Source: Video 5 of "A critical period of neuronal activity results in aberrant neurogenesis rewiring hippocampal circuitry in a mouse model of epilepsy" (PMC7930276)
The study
The authors label adult-born granule cells of the mouse dentate gyrus with retroviruses, alter their activity at different ages, and examine their development, connections and calcium signals, with or without seizures induced by pilocarpine.

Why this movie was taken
It belongs to the live calcium imaging of acute hippocampal slices from pilocarpine-treated female C57BL/6 mice. A retrovirus made about 2-week-old adult-born granule cells express the calcium indicator GCaMP6f (green, brighter when calcium rises). The text cites this movie where bicuculline, a GABA-A receptor blocker (10 or 20 µM; the paper gives both), is bath-applied after the sodium channel blocker TTX; exactly which drug step this file shows is not certain. Single panel, widefield microscope, room temperature. Images were captured at 2 per second, in 60 s periods per condition; the file has 60 frames, no printed clock, and its real time span is not stated. Repeated exposure can bleach fluorescence. Scale bar 30 µm.

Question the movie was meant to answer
What does the calcium signal of these young cells do over time under the drug condition?

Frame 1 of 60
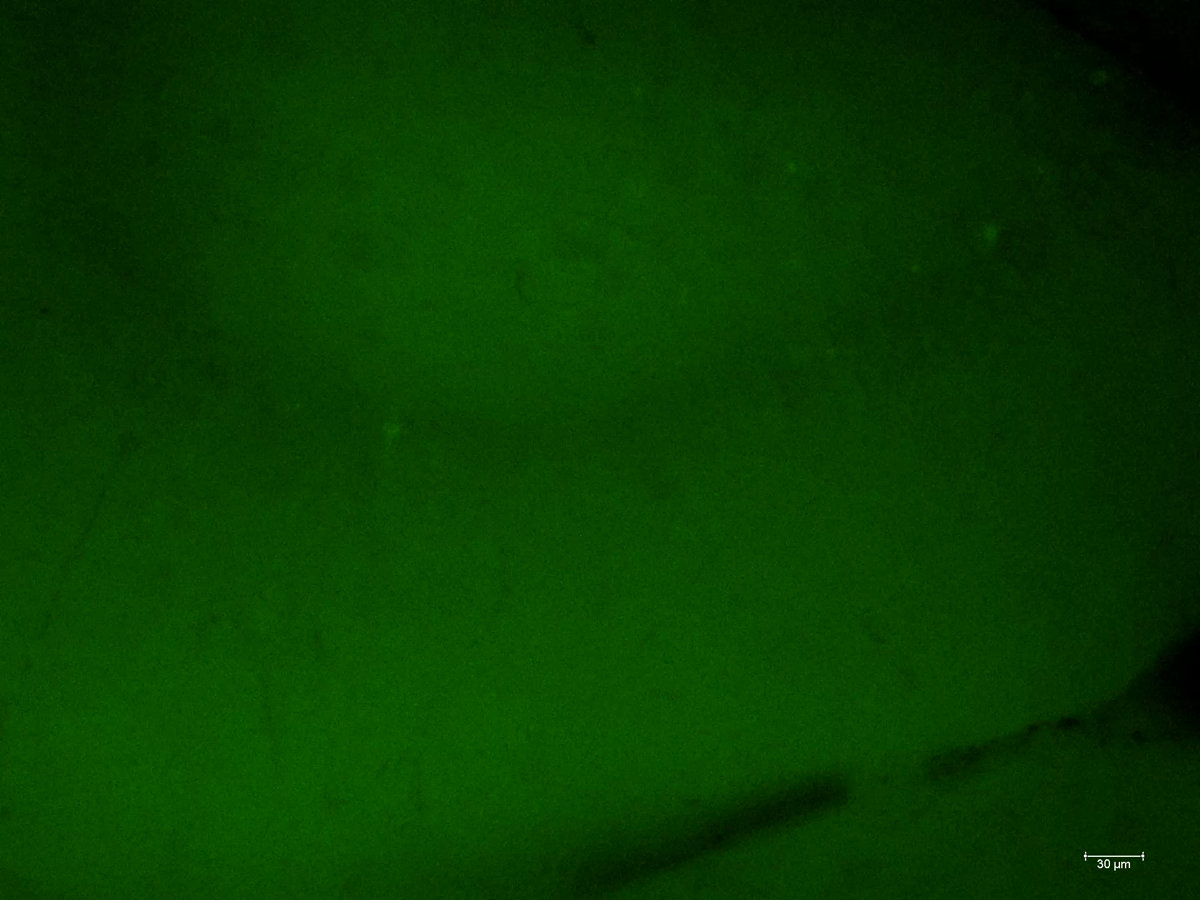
The slice holds a sparse cohort of adult-born granule cells, about two weeks old, scattered among unlabelled mature neurons and glia of the dentate gyrus. Retrovirus integrates only into dividing cells, so GCaMP6f marks neurons born around the injection. In other work, granule cells of this age receive GABA before much glutamate input; their chloride is still high, so opening GABA-A receptors depolarizes them and can admit calcium through voltage-gated channels. TTX blocks sodium spikes across the network, leaving ambient GABA and spike-independent release, and bicuculline then removes the GABA-A component. If that drive sustains calcium here, GCaMP6f should fall or its transients should stop; calcium that persists would point to other sources, such as glutamate, intrinsic channels or internal stores.

At this moment the labelled cells appear to be at low calcium: only a few small spots, probably somata, stand slightly above the diffuse glow of the tissue, one beside a darker curved band that may be the granule cell layer, the clearest other one farther along toward the tissue edge. The broad glow is probably autofluorescence and out-of-focus light, so it cannot be read as network activity. One frame gives no baseline, and the drug step is uncertain.

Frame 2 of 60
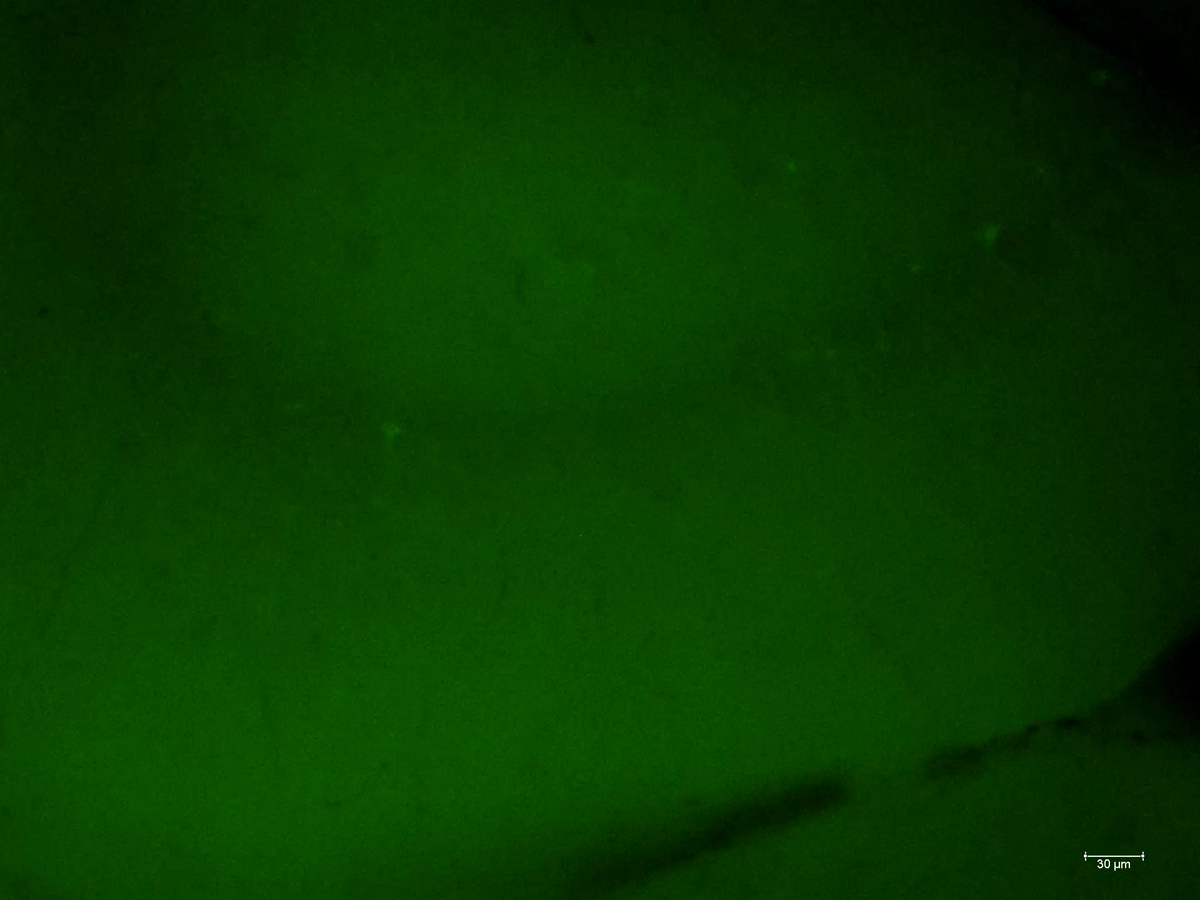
The young granule cells show no clear calcium event over this step. The soma beside the dark band and the one nearer the tissue edge keep their places and faint GCaMP6f signal; they stand out slightly better mainly because the tissue around them has dimmed. That dimming spreads through areas with no visible labelled cells, so it probably reflects early bleaching of autofluorescence or a change in illumination, and should not be read as bicuculline removing a GABA-driven calcium signal.

The persistence of the somata says little about their calcium level, since resting GCaMP6f, autofluorescence and a small sustained calcium load would look alike here. Two frames are also too few to show whether transients have stopped: in other work, spontaneous events in immature neurons can be many seconds apart. A drug effect would have to appear as a change in the somata relative to their immediate surroundings.

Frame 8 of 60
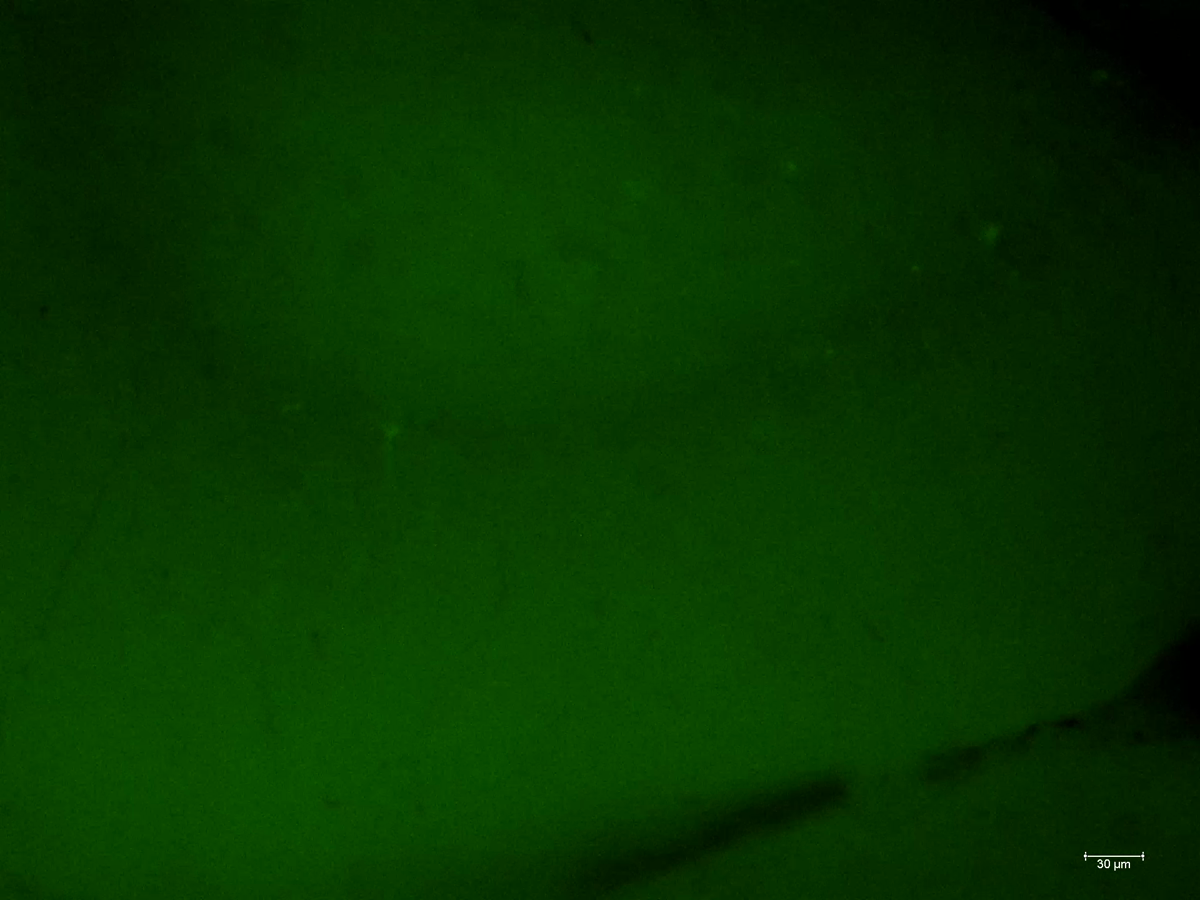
The young granule cells remain quiet over these few seconds: no soma brightens and decays as a GCaMP6f transient would, and the cell beside the dark band and the one nearer the tissue edge both keep a faint, steady signal. The first soma sends out a faint, thin process, followed for about 30 µm and already present at the start of this stretch. It leaves on the outer side of the curved band. A granule cell layer curves around the hilus, so this side is the molecular layer and the process is probably the primary apical dendrite, growing in the normal direction. It looks clearer at the end, but only within its frame-to-frame variation, so this is no sign of dendritic calcium entry.

The tissue glow keeps falling gradually, including where no labelled cells are visible, which strengthens the bleaching explanation. The absence of transients is compatible with TTX having removed spike-driven calcium entry, with or without GABA-A block. It is equally compatible with a naturally silent interval, so bicuculline's contribution cannot be separated here.

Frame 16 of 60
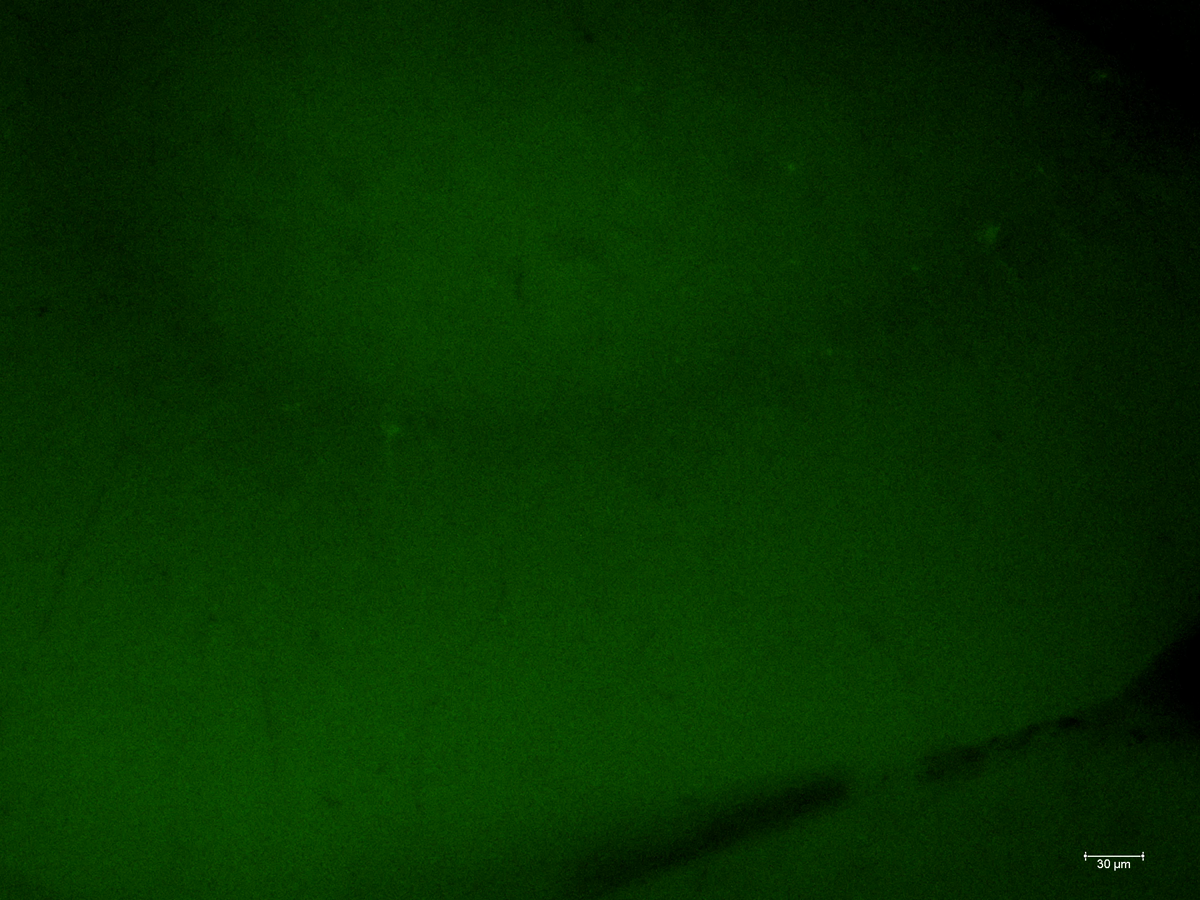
The young granule cells show no calcium transient in this stretch. The soma beside the dark band and the one nearer the tissue edge stay visible throughout, and neither brightens and then decays. Both dim in absolute terms, but each holds its brightness relative to the unlabelled tissue around it, and so does the probable dendrite. Shared bleaching is therefore the simplest reading, and nothing suggests that resting calcium falls in these cells.

Sampling limits what this silence means. The interval lasts about four seconds at the stated two images per second, or about eight if the file keeps every second image of a 60 s period. A large calcium rise should persist for at least a frame or two, since GCaMP6f decays over hundreds of milliseconds and more slowly at room temperature, but small or local dendritic entry could disappear in the glow. Quiet cells are what would be expected if spikes and depolarizing GABA no longer open enough voltage-gated calcium channels, but without knowing the drug step that remains a guess.

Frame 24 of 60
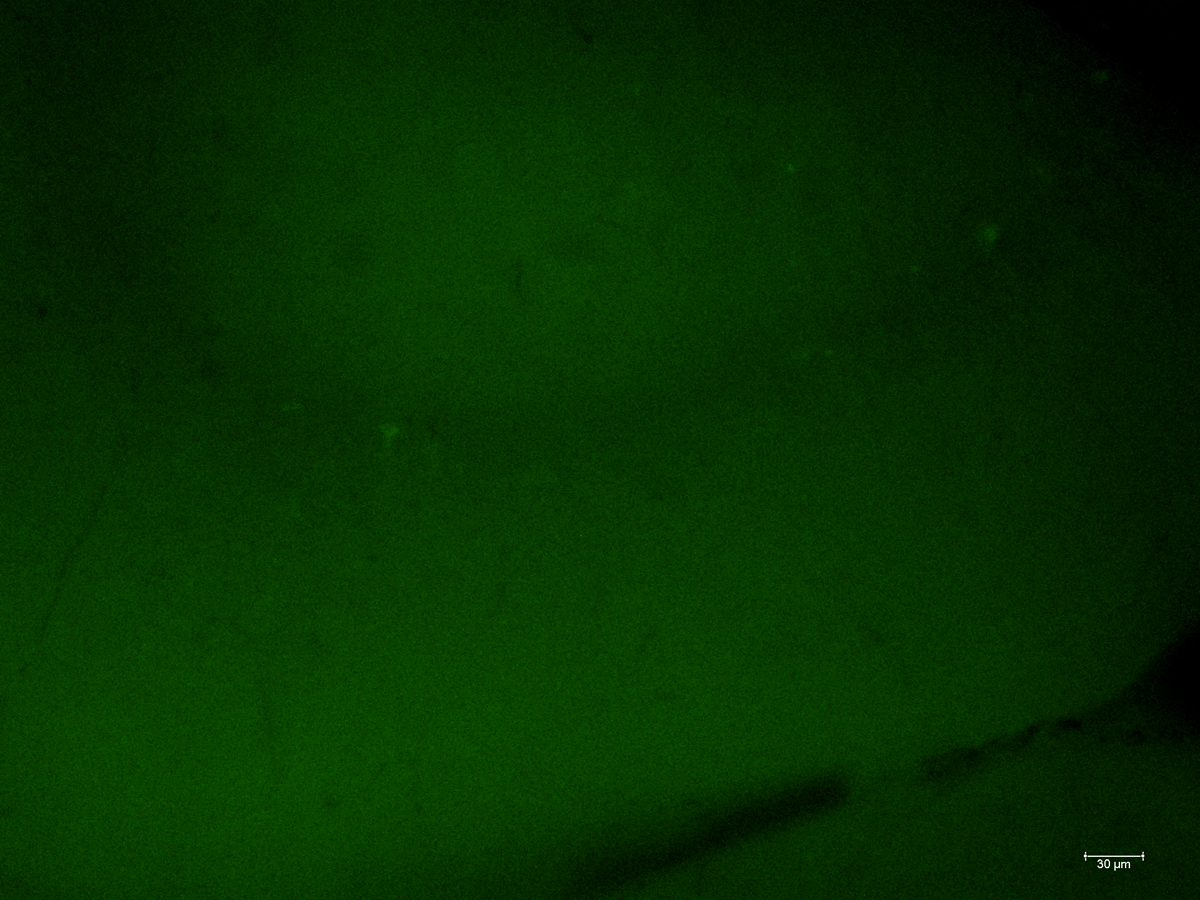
The young granule cells stay quiet: no soma or process gives a rise and decay in GCaMP6f. The somata beside the dark band and nearer the tissue edge stand out slightly more from the fading tissue than before, by roughly a tenth. Unlabelled blood vessels gain similar contrast as dark gaps over the same frames, so this is a change in the image and not a rise in calcium. Neither soma drops relative to its surroundings, so there is no sign of a GABA-driven calcium load being withdrawn during this stretch. If bicuculline had equilibrated before recording, any such drop would already be over.

The cells also show no shared calcium event. In other work, blocking GABA-A receptors with spiking intact can provoke synchronous bursts, especially in epileptic tissue. Their absence would fit TTX preventing network recruitment, but young cells with few glutamate inputs might not report such bursts, and the drug step remains uncertain.

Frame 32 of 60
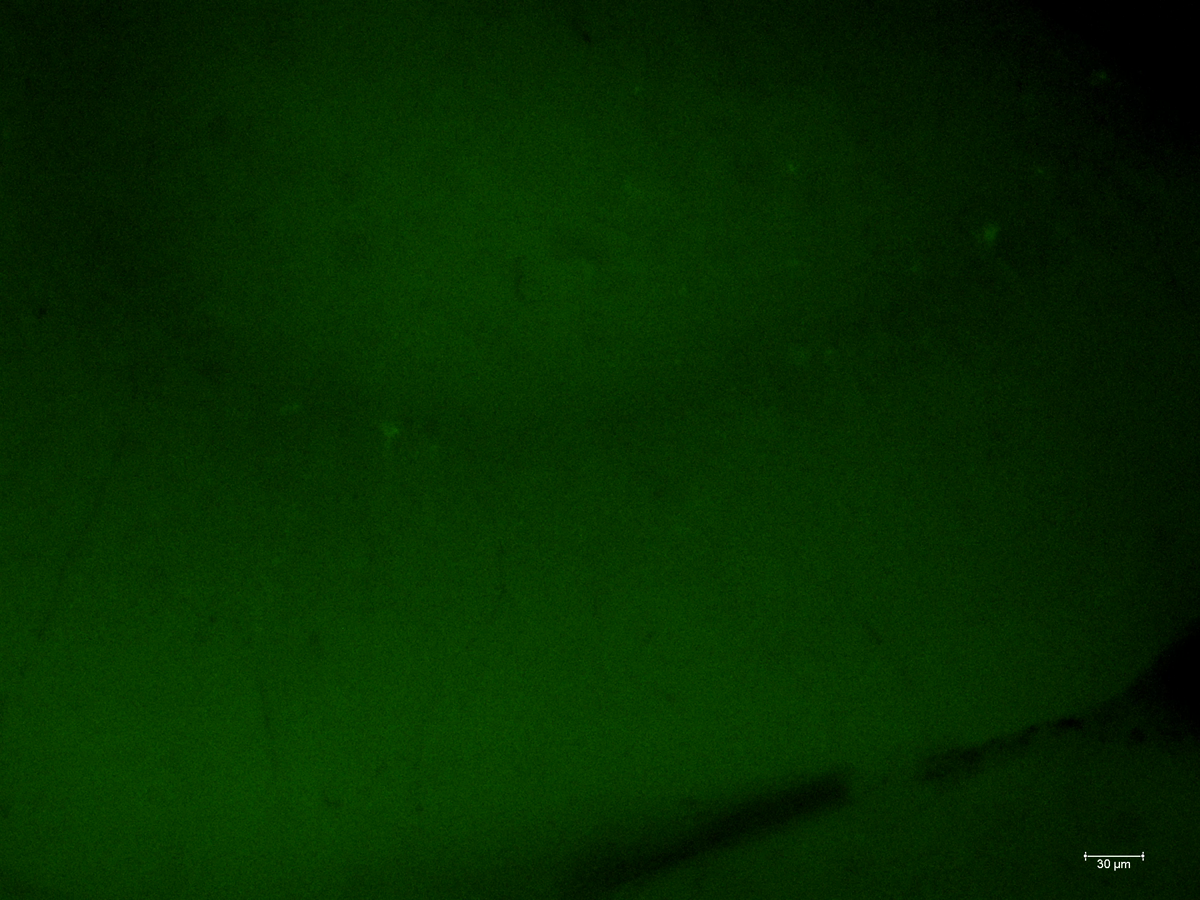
The young granule cells again show no calcium event. The soma beside the dark band and the one nearer the tissue edge keep a faint, nearly constant GCaMP6f signal, and the small variations in the first soma and its probable dendrite come and go between neighbouring frames. The unlabelled tissue dims slightly further, so these cells still show no selective loss of signal.

The silence now spans about 16 seconds at two images per second, or about 31 if every second image was kept. Over that time calcium entry and removal by membrane pumps, exchangers and stores are probably balanced at a low level. The lack of a progressive rise also argues against gross calcium overload, as in dying neurons. It does not prove that these two cells could respond: within this recording, drug-suppressed cells, naturally silent cells and unresponsive ones look the same, and GCaMP6f reports small changes near resting calcium poorly.

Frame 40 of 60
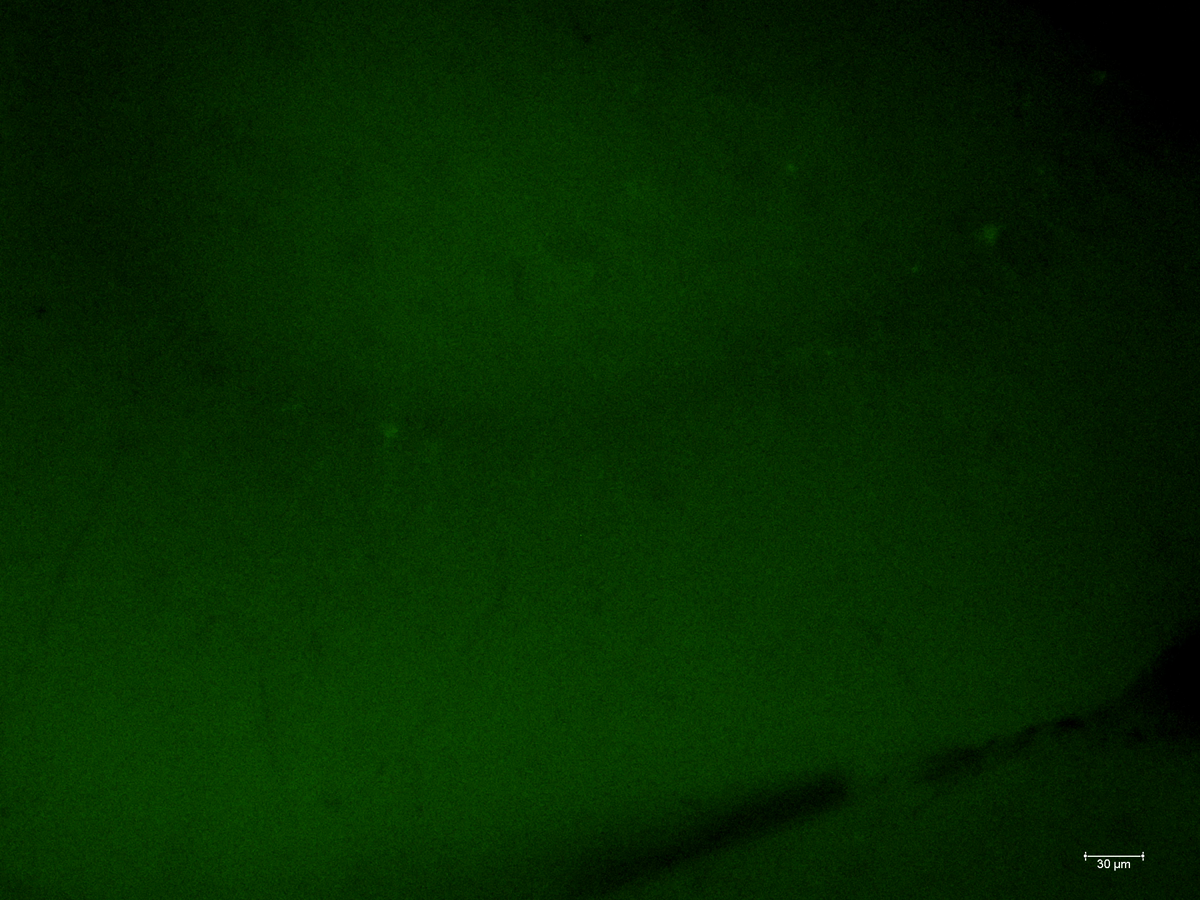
The young granule cells remain quiet, including one known to be capable of a large response. Neither main soma brightens and decays. The fainter spot about 24 µm along the band from the first soma also stays low; it is a labelled cell, because in the paper's Movies 4 and 6, which show this same field, it brightens strongly and fills a dendrite running parallel to its neighbour's. The first soma and its dendrite look slightly weaker at times, but only within the flicker of neighbouring frames.

In other work, immature granule cells have input resistance above 1 GΩ and fire low-threshold calcium spikes through T-type channels (PMC11974363), so modest depolarization can admit calcium even without sodium spikes. TTX alone therefore need not silence them. If bicuculline is present, losing GABA-A depolarization could help keep these channels closed, but that is a guess: the cells may simply be receiving too little input, or their T-type channels may be inactivated, as reported at the depolarized resting potential of very young granule cells (PMC7084234). Single spike-independent release events would probably be too small to detect here.

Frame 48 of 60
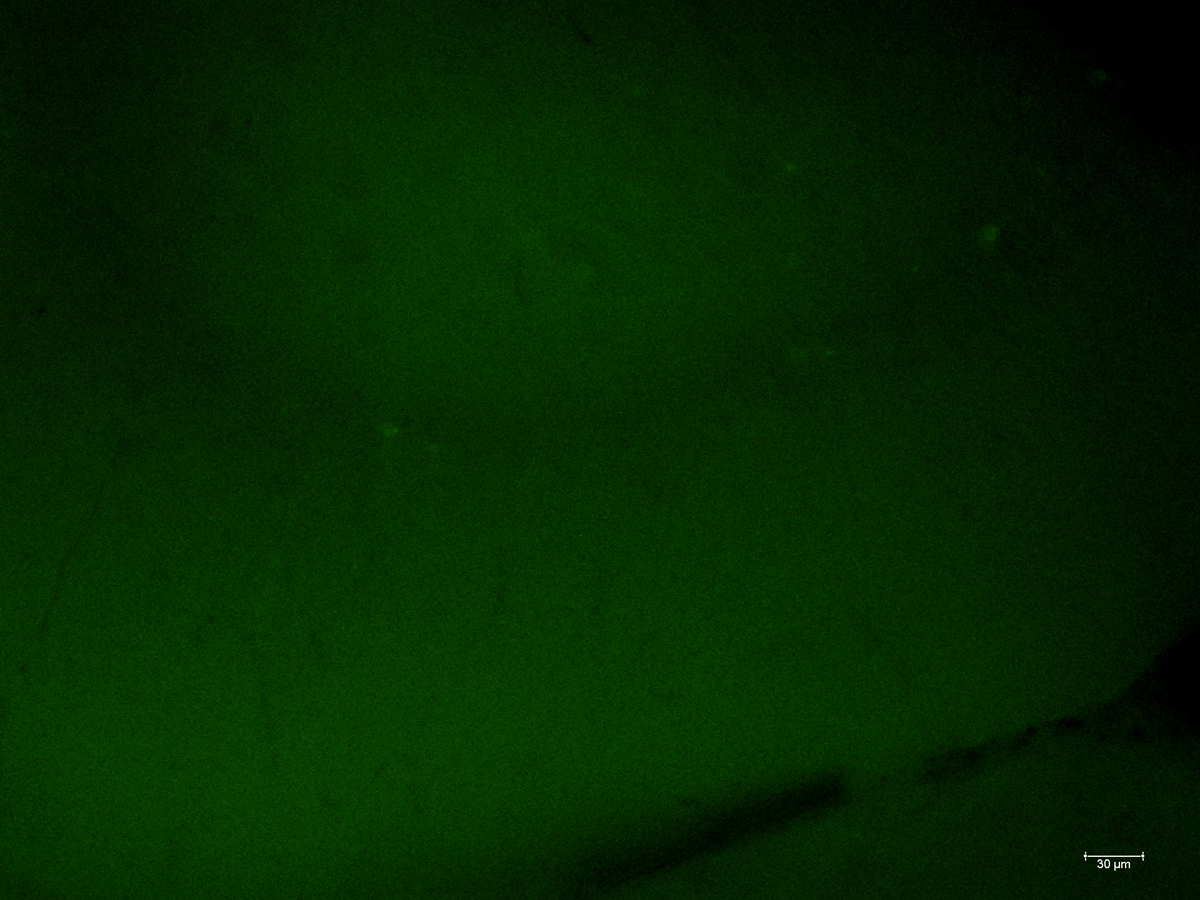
The young granule cells still show no calcium event. The soma beside the dark band, its fainter neighbours and the cell nearer the tissue edge all hold a low GCaMP6f signal. The edge cell looks slightly weaker at the end, but no more than flicker and the shared fading of unlabelled tissue would explain.

The quiet now covers about 24 seconds at two images per second, or about 47 if every second image was kept, which bears on a source that TTX and bicuculline do not block directly. In other work, metabotropic receptors can release calcium from internal stores through IP3, often as rises lasting seconds. A large somatic rise of that kind should span several frames, and none appears, so strong store release is unlikely in these cells during the recording. Weak or dendrite-restricted release could still be missed. The stores may simply not be triggered, since blocking spikes probably also reduces the transmitter release that would activate those receptors.

